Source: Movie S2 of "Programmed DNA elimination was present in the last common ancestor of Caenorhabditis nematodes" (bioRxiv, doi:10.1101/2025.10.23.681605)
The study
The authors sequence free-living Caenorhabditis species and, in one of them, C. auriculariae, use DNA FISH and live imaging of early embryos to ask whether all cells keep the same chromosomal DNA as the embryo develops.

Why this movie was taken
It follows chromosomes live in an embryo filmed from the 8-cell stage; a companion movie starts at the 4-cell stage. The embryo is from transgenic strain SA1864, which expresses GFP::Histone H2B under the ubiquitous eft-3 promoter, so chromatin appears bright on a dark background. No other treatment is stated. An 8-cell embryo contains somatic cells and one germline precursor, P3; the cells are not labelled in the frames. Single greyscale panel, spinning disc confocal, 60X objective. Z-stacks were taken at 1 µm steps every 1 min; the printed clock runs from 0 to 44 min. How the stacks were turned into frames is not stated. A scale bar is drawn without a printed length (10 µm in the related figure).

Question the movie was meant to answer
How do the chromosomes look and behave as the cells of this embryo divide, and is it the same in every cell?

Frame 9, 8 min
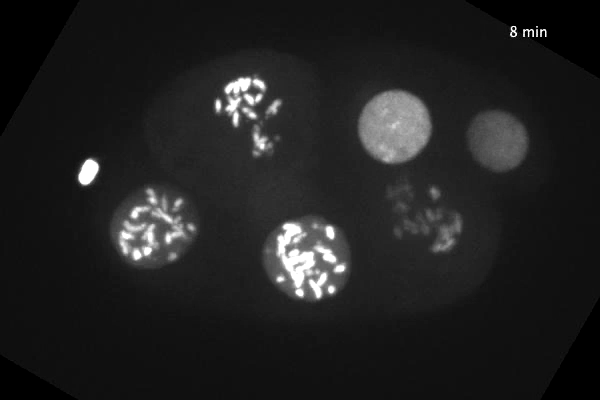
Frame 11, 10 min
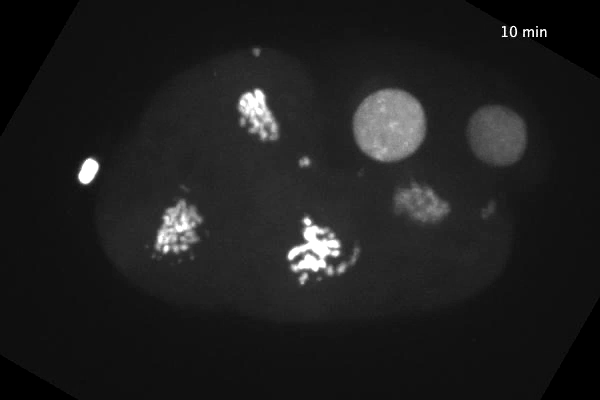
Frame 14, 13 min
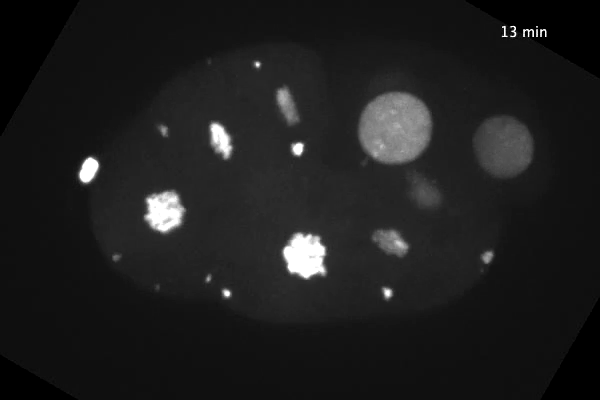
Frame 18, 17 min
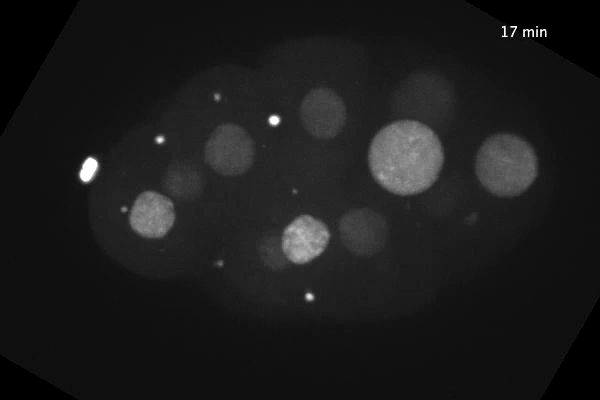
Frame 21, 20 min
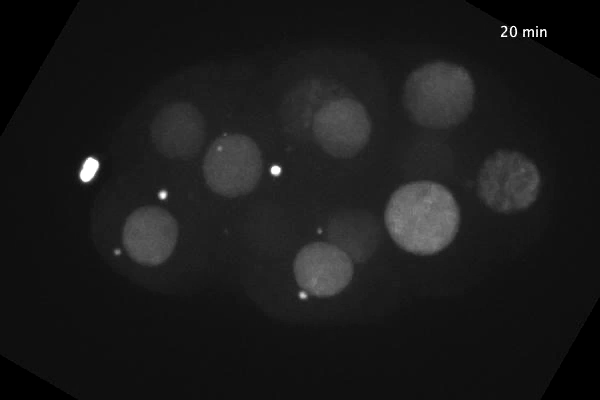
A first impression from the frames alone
Six cells expel chromatin at mitosis, while one posterior cell divides without visible loss. Seen: in six cells, H2B-positive pieces leave the spindle before anaphase, stay out of both sister sets and are absent from the rebuilt nuclei. The posterior-most, smallest-nucleus cell gathers and splits its chromatin by 33 min with no new clumps. Inference: somatic programmed DNA elimination with germline retention, which is not the behaviour of C. elegans. The limits are one embryo, an inferred P3 identity and incomplete depth sampling.

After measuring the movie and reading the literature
Body cells discard chromatin, the germline cell doesn't
In one worm embryo, six of six dividing body-forming cells throw small pieces of chromatin out of the chromosome set while the single germline precursor divides with no visible loss, which is the programmed DNA elimination that the authors themselves report from this movie.

The main limits come first. This is one embryo, one P3 division and incomplete depth, and H2B does not reveal which DNA is lost. No second live 8-cell embryo exists among the movies. Within those limits the first reader is right on both counts, and the paper says so itself.

In the 8-cell embryo of Caenorhabditis auriculariae, all six somatic cells that divide during the movie expel small H2B-bright pieces: the four AB cells, MS and E. The seventh somatic cell, C, only reaches prophase. Pieces are off the chromosome set before the sisters part. Isolated spots are absent in the first nine frames and present in every frame from the tenth. In the three cells measured, pieces lie 3 to 30 degrees from the long axis of the plate. They are left out of the sister sets and persist as round spots. A few later overlap nuclei; one slides across and off, and two are sharp over a blurred nucleus, so overlap in depth is the likely reading.

The posterior-most cell, labelled P3 by the authors, behaves differently. Its chromosomes look like longer bars, although my crude counts do not separate it from every somatic cell. They gather and split by 33 min with no new piece detected. The single spot nearby was present while the P3 nucleus was intact, and the authors mark it as a neighbour's signal. I could not trace it to a named cell. Bleaching cannot explain the absence, because later E fragments are easily detected. One P3 sister fades out of focus, so a hidden piece cannot be excluded by the movie alone. In the companion movie all four 4-cell-stage mitoses are free of expelled pieces.

The best explanation is programmed DNA elimination in somatic cells with germline retention. The proof of sequence is the paper's, not the movie's: FISH shows satellites and telomere signal kept in the germline and lost from somatic nuclei, and six germline chromosomes become thirteen somatic ones. What moves the pieces and what spares P3 are untested.

The text already states the movement to the cortex, the exclusion from nuclei and the lack of loss in P3, and Fig. 4D shows cells from this movie. In Ascaris, by a review opened here, eliminated DNA instead stays at the plate in anaphase; that contrast is interesting but small. The 7-15% H2B share is biased upward and is not DNA content.

Verdict: real, correctly interpreted, already the paper's own result.

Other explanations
1. Chromosome missegregation or light damage. For: one embryo, and pieces can look similar. Against: 6 of 6 somatic mitoses, the same pre-anaphase timing, 0 of 4 in S1, 0 of 1 in P3, and FISH in fixed embryos. 0.02.
2. P3 also expels pieces outside the imaged depth. For: n = 1, one sister fades. Against: long bars, no new spot, FISH retention in P3/P4. 0.02.
3. Bleaching or display artefact. Against: later E fragments are easily detected. Below 0.01.
4. Polar bodies or aggregates. Against: pieces emerge from the chromosome set; the polar body sits apart at the anterior edge. Below 0.01.

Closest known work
Nearest: the source preprint (PMC13370393, read by DOI): the same movie, the same result.
PMC9894435, opened, Ascaris review: the same somatic loss and germline retention in early divisions. Differs: eliminated DNA aligns at the plate and stays there in anaphase. It already lists C. monodelphis among nematodes with elimination.
PMC9071541, opened in part: Parascaris chromatin loss only in somatic cells.
PMC8022731 (Oscheius tipulae), found, not opened.
Left as new beyond the source: only the measured exit angle in three cells.

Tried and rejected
Spot near P3 as a P3 fragment: rejected, it predates P3 nuclear breakdown. Linking it to the earlier ABpr spot failed: the track is lost around frames 24-26. 
Fragments re-entering nuclei: three overlaps examined, all consistent with projection. 
Expelled H2B share of 7-15% against 0.7-2.3% of genome lost per species: not claimed, because projection, focus and (in ABpl and E frame 39) saturation bias it upward. 
Automated chromosome counts: do not separate every somatic cell from P3.

